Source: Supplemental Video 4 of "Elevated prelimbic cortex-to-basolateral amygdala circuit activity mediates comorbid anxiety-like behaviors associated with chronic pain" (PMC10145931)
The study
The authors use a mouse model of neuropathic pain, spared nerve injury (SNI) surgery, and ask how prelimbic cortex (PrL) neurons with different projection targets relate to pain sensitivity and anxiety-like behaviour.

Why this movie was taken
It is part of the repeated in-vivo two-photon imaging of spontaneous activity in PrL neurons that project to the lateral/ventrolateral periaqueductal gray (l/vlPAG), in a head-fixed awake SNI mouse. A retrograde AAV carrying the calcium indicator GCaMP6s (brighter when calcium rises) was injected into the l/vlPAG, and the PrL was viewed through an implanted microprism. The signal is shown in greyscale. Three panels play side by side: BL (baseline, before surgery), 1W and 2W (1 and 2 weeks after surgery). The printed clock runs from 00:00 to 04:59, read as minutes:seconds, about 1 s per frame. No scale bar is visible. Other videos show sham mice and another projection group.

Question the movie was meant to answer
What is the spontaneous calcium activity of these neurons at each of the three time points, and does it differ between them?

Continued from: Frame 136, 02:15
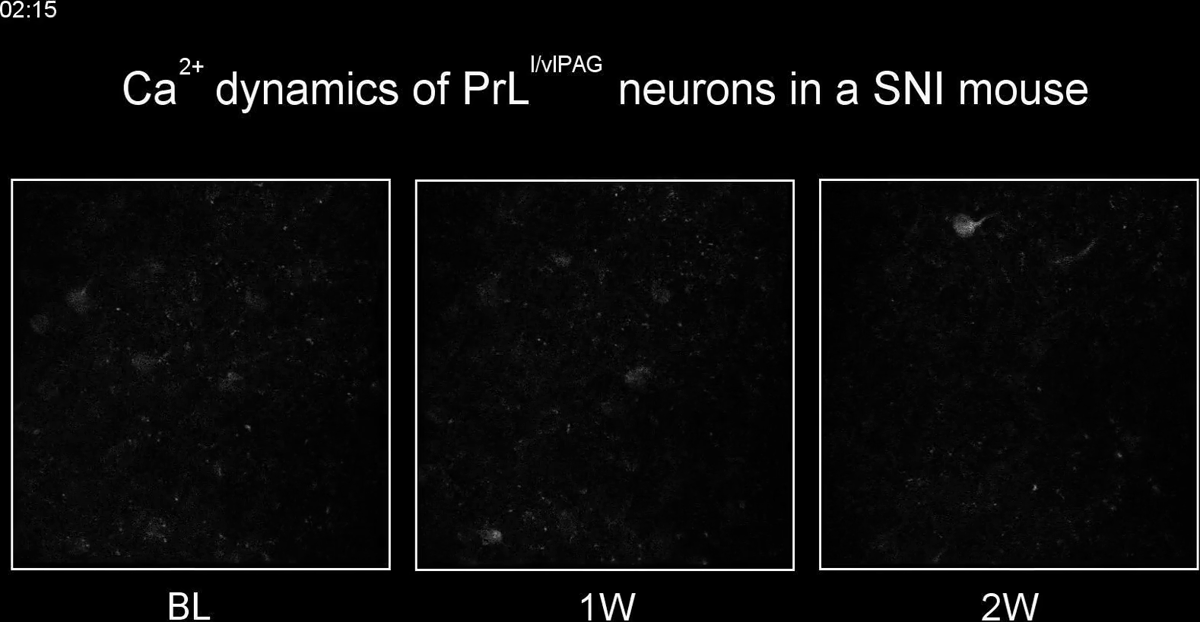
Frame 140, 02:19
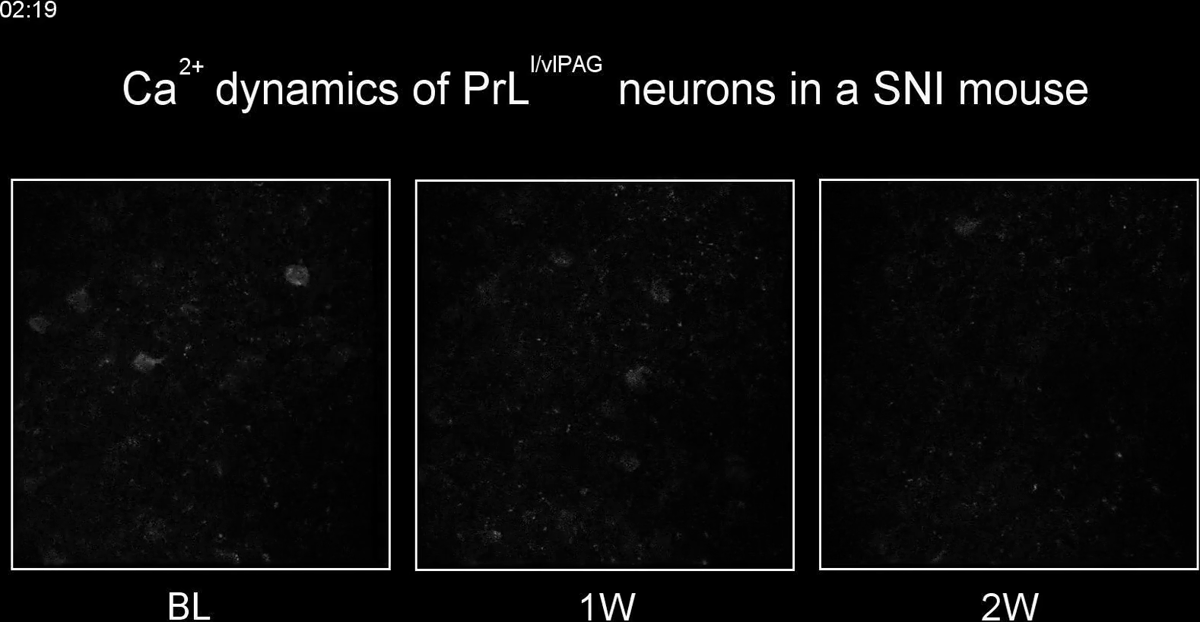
The baseline far-left neuron fires again just before another tissue shift. Its soma jumps at 02:17 while the landmark spots are at full brightness, so this is probably a real calcium transient, and a small lower soma flashes with it. At 02:18 the spots drop to about 60% of normal and by 02:19 to under half, the mid-field soma fades, and the upper-right soma and the left-of-centre neuron with its dendrite stand out. The exchange of one set of structures for another shows that the imaged depth has moved, so the reappearance of the cells seen at 02:10 cannot be read as a group firing together. Some firing may accompany it, since movement or arousal can change prefrontal activity, but this view cannot separate the two.

At 2W, the upper neuron's burst was short: soma and dendrite dim by 02:16 and are faint from 02:17, and the neighbouring process is gone by 02:16. At 1W, the lower-edge neuron also falls by 02:16, while an upper-right soma rises modestly at 02:18.

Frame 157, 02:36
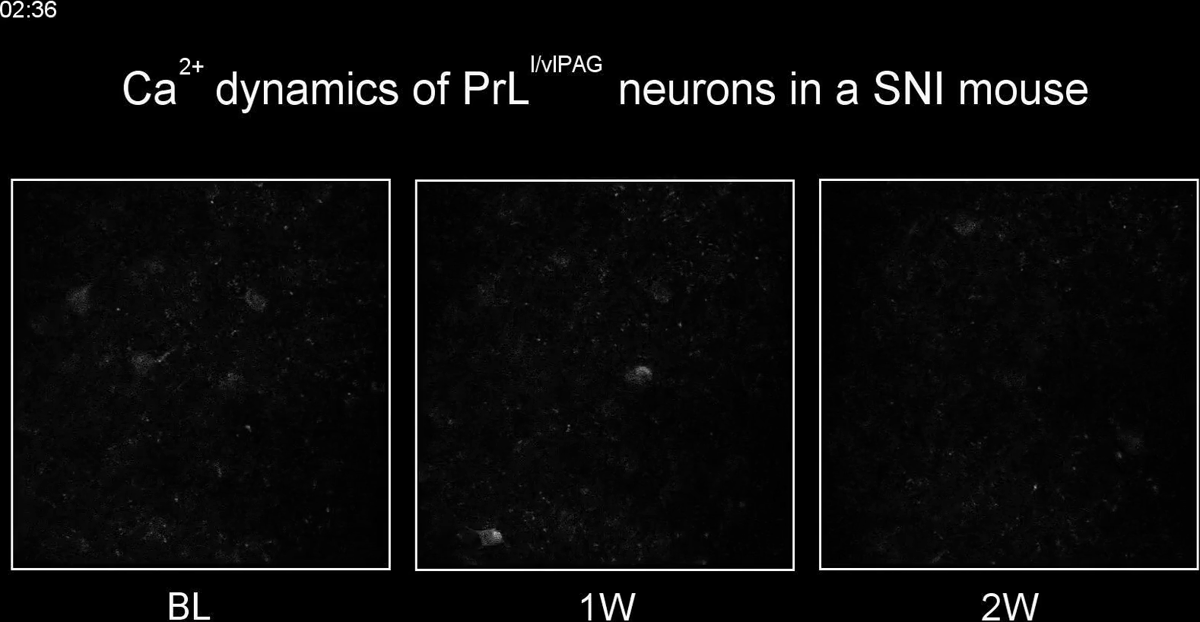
Baseline neurons are seen from a displaced depth until about 02:27, and several cells there are bright. The landmark spots are at about 40% of normal at 02:20 and 70% from 02:22 to 02:26. The left-of-centre neuron and its dendrite, the upper-right soma, a second upper soma, and a neuron with a dendrite beside the mid-field soma all stand out, partly because they are now nearer focus. Calcium still changes within this view: the far-left soma flares at 02:24, 02:26 and 02:28. The second upper soma is brightest at 02:29, when the spots are back, and the left-of-centre neuron declines over several seconds afterwards, so both were probably firing. The upper-left neuron flares at 02:35.

At 1W, focus is steady and the mid-field neuron has a large, brief burst alone at 02:27. It fires again with the lower-edge neuron at 02:36 while upper neighbours barely change: selective, near-coincident firing.

The upper 2W neuron bursts at 02:22 and 02:27–02:28, dim between, so its silence has given way to intermittent firing; a faint low-right soma appears at 02:30 and 02:36.

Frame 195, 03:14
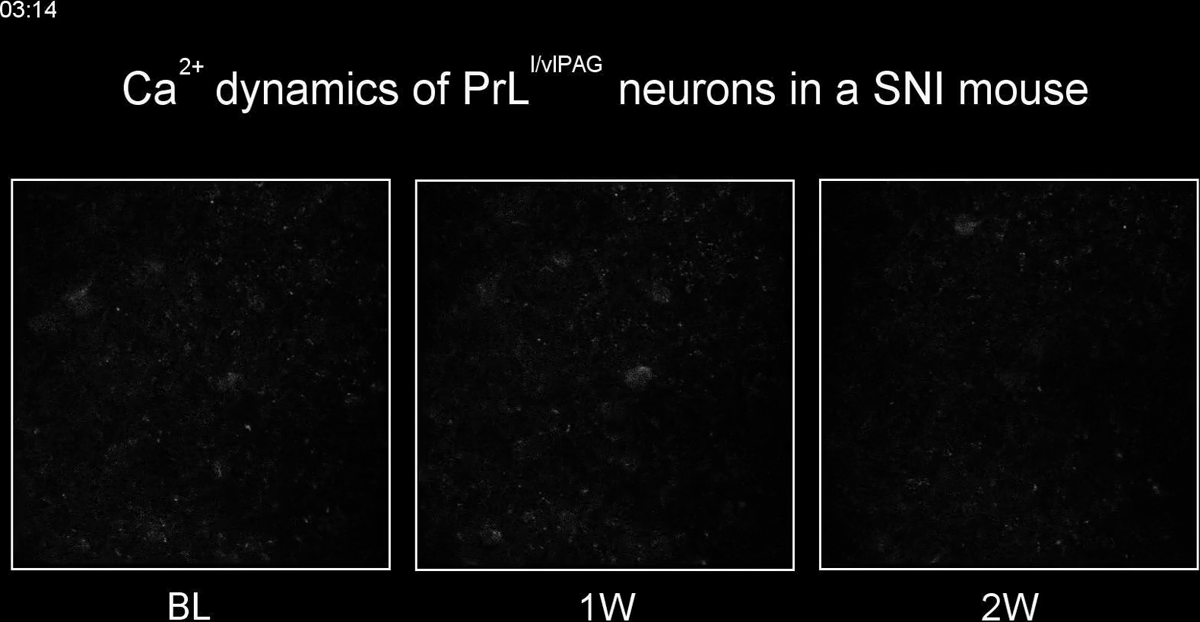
The pathway settles back into sparse firing, with different neurons taking brief turns while the tissue is steady. At baseline, the left-of-centre neuron is lost by 02:37. The upper-left neuron then carries much of the activity, brightening at 02:39, 02:58 and 03:01, the last two with a lower soma. A soma beside the usual upper-right position flares at 02:59 and 03:09. The mid-field soma and nearby spot hold throughout, so these are probably calcium transients rather than refocusing. The upper-right and left-of-centre cells stay near invisible in this steady view, as expected if they lie at another depth, are silent, or both.

At 1W, the mid-field neuron rises at 02:56 and the lower-edge neuron bursts at 02:58, while a far-left soma is weakly raised at 02:53–02:54.

At 2W, the upper neuron rises repeatedly but modestly, clearest at 02:53 and 03:04 and staying up to 03:08. The low-right soma brightens at 02:49 for about a second, and a mid-field soma briefly at 02:52. At least three 2W cells are thus intermittently active, though two of them only weakly.

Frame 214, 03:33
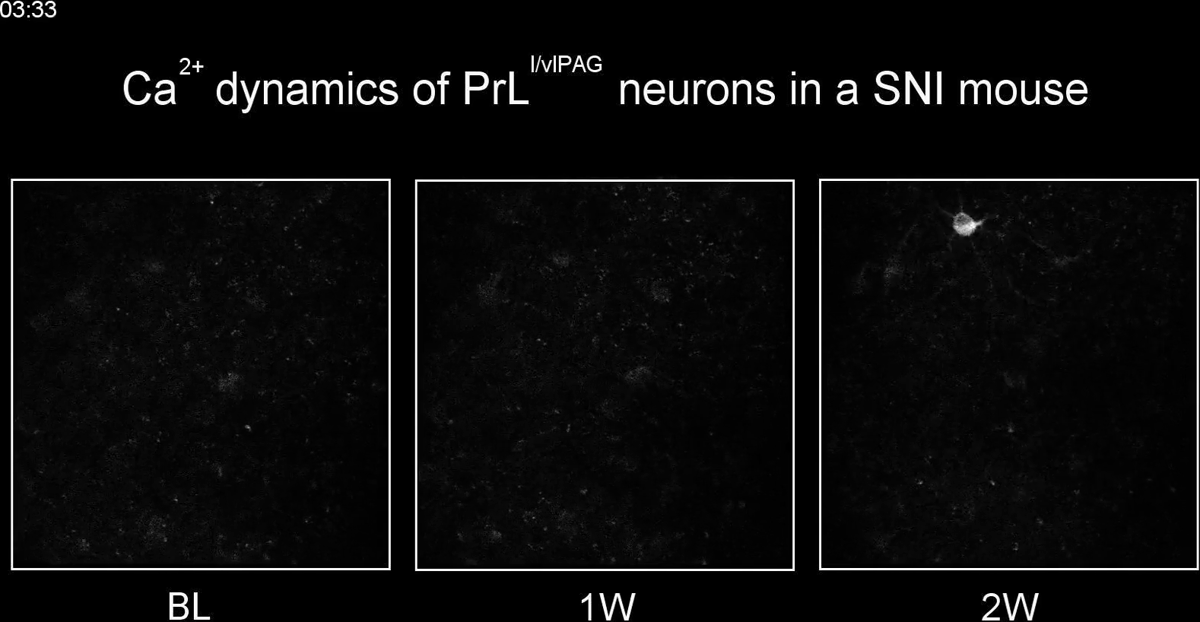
The upper 2W neuron brightens enormously at 03:33, but the tissue moves in the same second. The cell hovers near its faint level from 03:17 to 03:32, then its soma rises about ninefold and several dendrites appear around a darker nucleus. The usual landmark spots fall to about 40% of their brightness, new ones appear, and faint somata and processes on the left of the field come into view, so the imaged depth has clearly changed. A strong burst, with calcium entering soma and dendrites, remains likely because this soma is visible at both depths and brightens far more than anything else. The size of the rise and the sudden spread of dendrites cannot be trusted, since better focus would produce part of both. A movement of the mouse could have displaced the brain and accompanied the firing.

At baseline, an upper soma flares alone at 03:17, and the upper-left and a lower soma rise together at 03:24; all are down by 03:27. At 1W, the lower-edge neuron rises weakly at 03:17, two upper somata follow faintly at 03:20, and the mid-field neuron flares clearly at 03:23.

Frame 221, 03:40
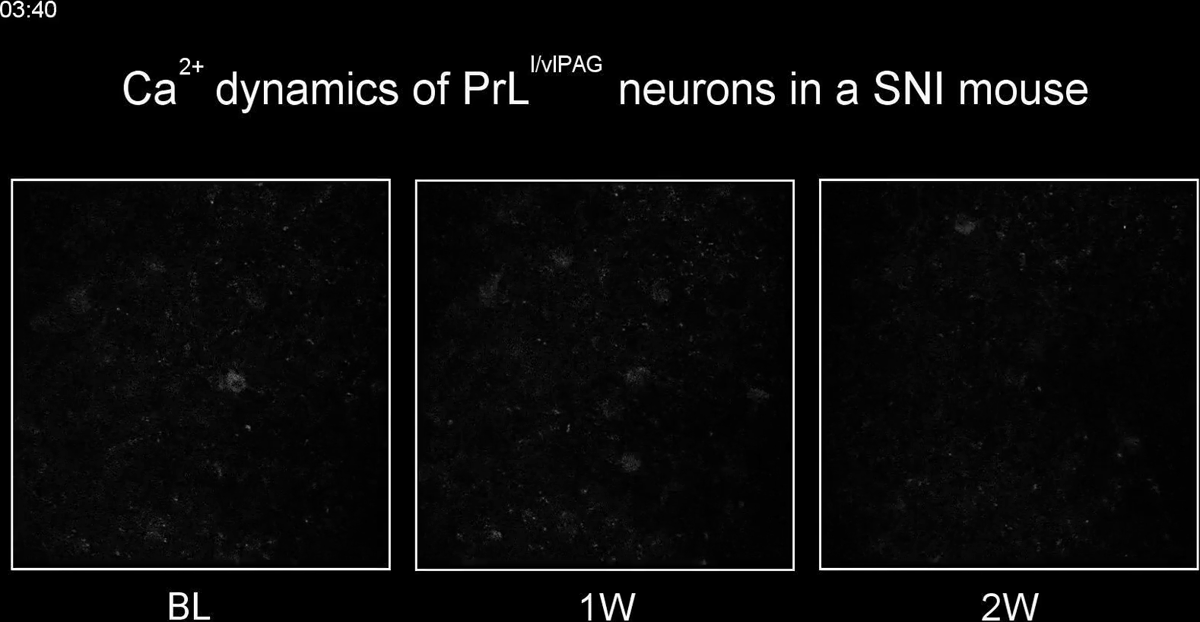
The upper 2W neuron's large signal decays while the tissue is still displaced. Its soma stays brilliant at 03:34, then loses nearly half its signal at 03:35 and more at 03:36, although landmark spots remain at about 30–45% of normal throughout, so calcium clearance after a burst probably explains much of this fall. Its fine dendrites fade at 03:34, but the depth is still changing then: a second neuron's soma and dendrite to its right come into view in that same second. That second neuron is a separate cell. A left soma appears at 03:33 and again at 03:37, during the excursion. The landmarks return at 03:37–03:38 and the cell is dim. A flare of its soma and proximal dendrite at 03:39, gone by 03:40, comes with the landmarks steady, suggesting a few more spikes.

At baseline, a lower soma flares alone at 03:36, then the mid-field neuron rises through 03:39–03:40. At 1W, two somata, one below mid-field and one near the right edge, appear together at 03:40 while the mid-field soma and landmarks hold: selective, near-coincident activity. The faint low-right 2W soma also returns.

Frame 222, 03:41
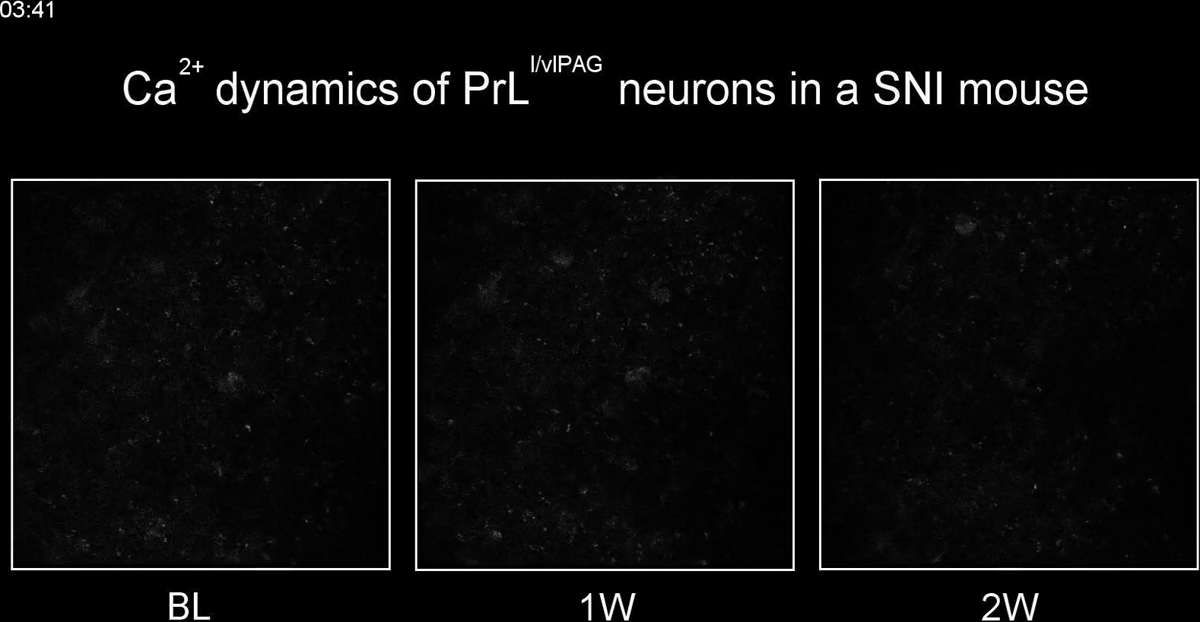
The baseline mid-field neuron has probably stopped its brief burst and begun clearing calcium. Its soma loses much of its signal within a second but stays visible, while the bright spot beside it and most other spots hold, so refocusing is unlikely to explain most of the fall. A faint elongated process appears below the upper-left soma, perhaps a dendrite with a weak calcium rise, though slight tissue movement could also reveal it.

At 1W, the two somata that appeared together at 03:40 are almost lost together, while the mid-field and upper somata remain and the landmark spots across the field keep their brightness. Tissue movement therefore does not easily explain the pair, and very brief firing in both cells is more likely. Loss within one second is fast for GCaMP6s, so each cell probably fired only a few spikes. The shared timing could come from common input.

At 2W, the low-right soma also fades and the upper neuron stays dim, with no new burst.

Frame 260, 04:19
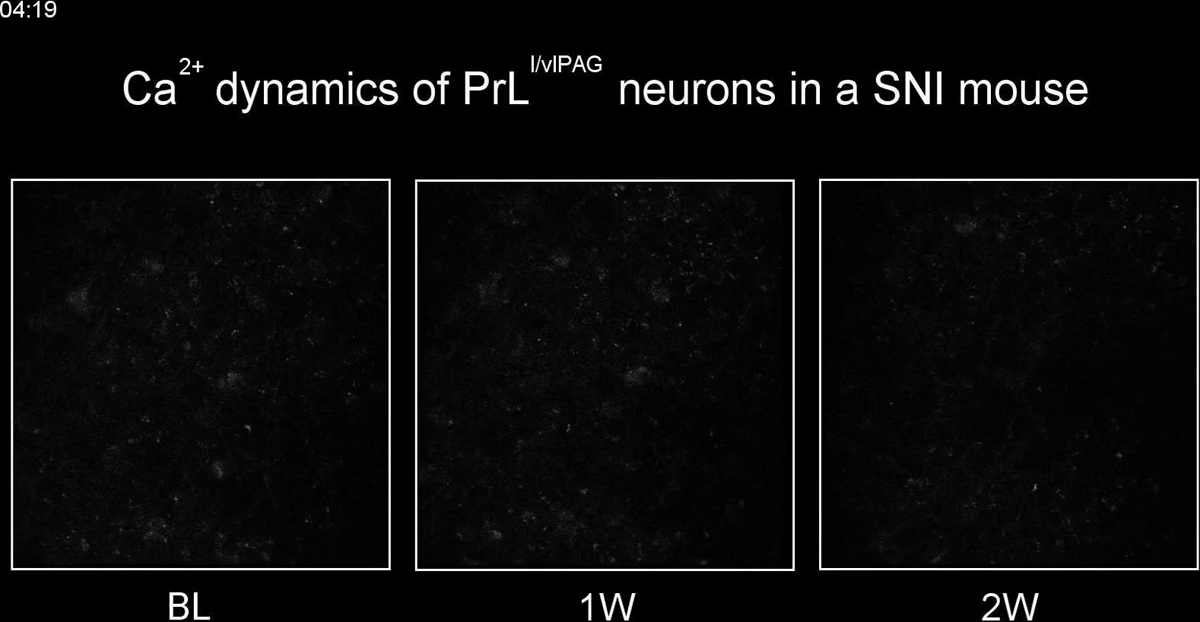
The 1W neurons are the most active in this interval, in small near-coincident groups. An upper soma brightens alone at 03:47. At 03:53 the below-mid-field and right-edge somata seen together at 03:40 fire again, and once more at 04:00, with a third soma just below mid-field. Landmarks hold at those times, so this recurring group probably reflects real firing and perhaps common input. A far-left soma flares at 03:54, the upper soma at 03:57 and the upper-right soma at 03:58. At 04:02–04:03 the landmarks dim briefly, so a tissue shift may contribute to the upper-right rise at 04:03–04:04. The mid-field neuron then flares strongly at 04:06 with focus restored and is near its earlier glow by 04:07, suggesting a short burst over mostly resting indicator.

At baseline, an upper soma rises at 03:53, the mid-field neuron flares around a dark nucleus at 04:00, and the upper-left soma rises weakly at 04:06. A lower soma flickers, as at 03:44 and 03:58.

The upper 2W neuron is raised at 03:47–03:48, strongest at 03:55, and weakly at 04:12. The process to its right lights up at 03:54, supporting a second neuron.

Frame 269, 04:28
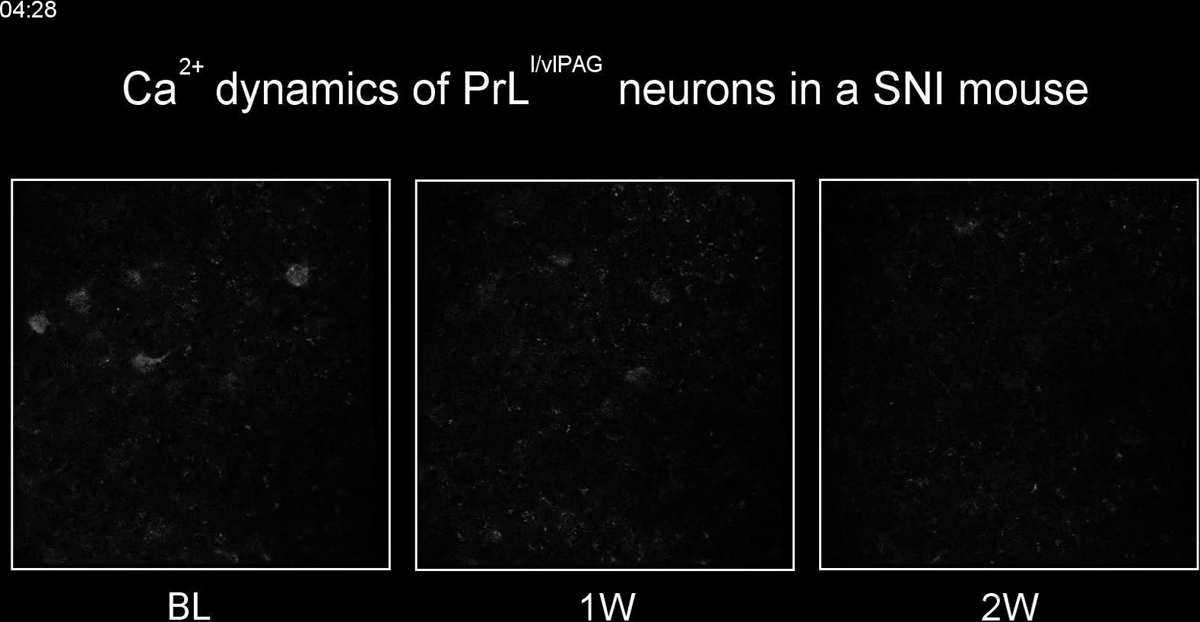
Baseline neurons fire together just before the tissue shifts again. An upper soma rises at 04:22, then at 04:24 the upper-left neuron with its dendrite, a lower soma and the right-edge soma brighten together while the landmark spots are still at full strength, so these are probably real calcium rises. At 04:25 the spots fall to three quarters of normal, reaching under half by 04:28, and the mid-field soma dims. In the same seconds the left-of-centre neuron with its dendrite and the upper-right soma appear, and the far-left soma climbs. The upper-right and left-of-centre cells have stood out before mainly when the imaged depth moved like this, so their shared appearance is weak evidence for a group firing together. The far-left soma can be seen in the usual view when active, so its climb more likely includes firing. The left-of-centre dendrite comes and goes during the shift, which says little about calcium clearance. A burst of movement or arousal could link the firing to the shift.

The 1W cells show no strong transient. At 2W, the low-right soma appears briefly at 04:26 and the upper neuron flares for about a second at 04:27.

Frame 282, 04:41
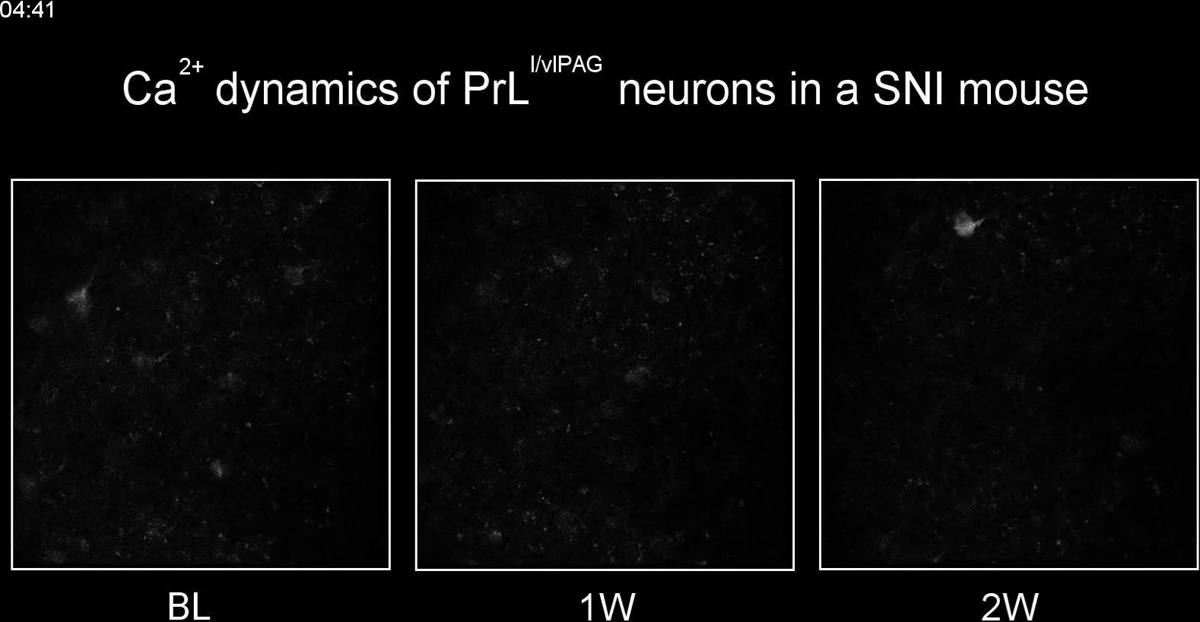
The displaced baseline view lasts until about 04:34, and its cells vanish mainly as the tissue returns. The landmark spots climb from about 55% of normal at 04:29 to 95% at 04:35, and the upper-right and left-of-centre neurons fade over the same seconds. The far-left soma behaves differently: it flares around a dark nucleus at 04:34 while they drop, so this is probably a new spike burst. At 04:38 the spots dip for one second and the upper-right soma reappears for that second, again pointing to depth. At 04:41 the upper-left neuron lights up with its dendrite and a lower soma brightens, as another shift begins; the pair had fired together at 04:24 just before the last one, so movement-linked firing is plausible.

At 1W, a soma below mid-field appears at 04:32, then the upper, upper-right and corner somata rise together at 04:33 with a process at the left edge. Landmarks stay near normal, so this is probably brief shared activity.

The upper 2W neuron stays faint until a sharp somatic and dendritic rise at 04:41. Landmarks there dim by about a tenth, too little to explain a sixfold rise, so a burst is likely.

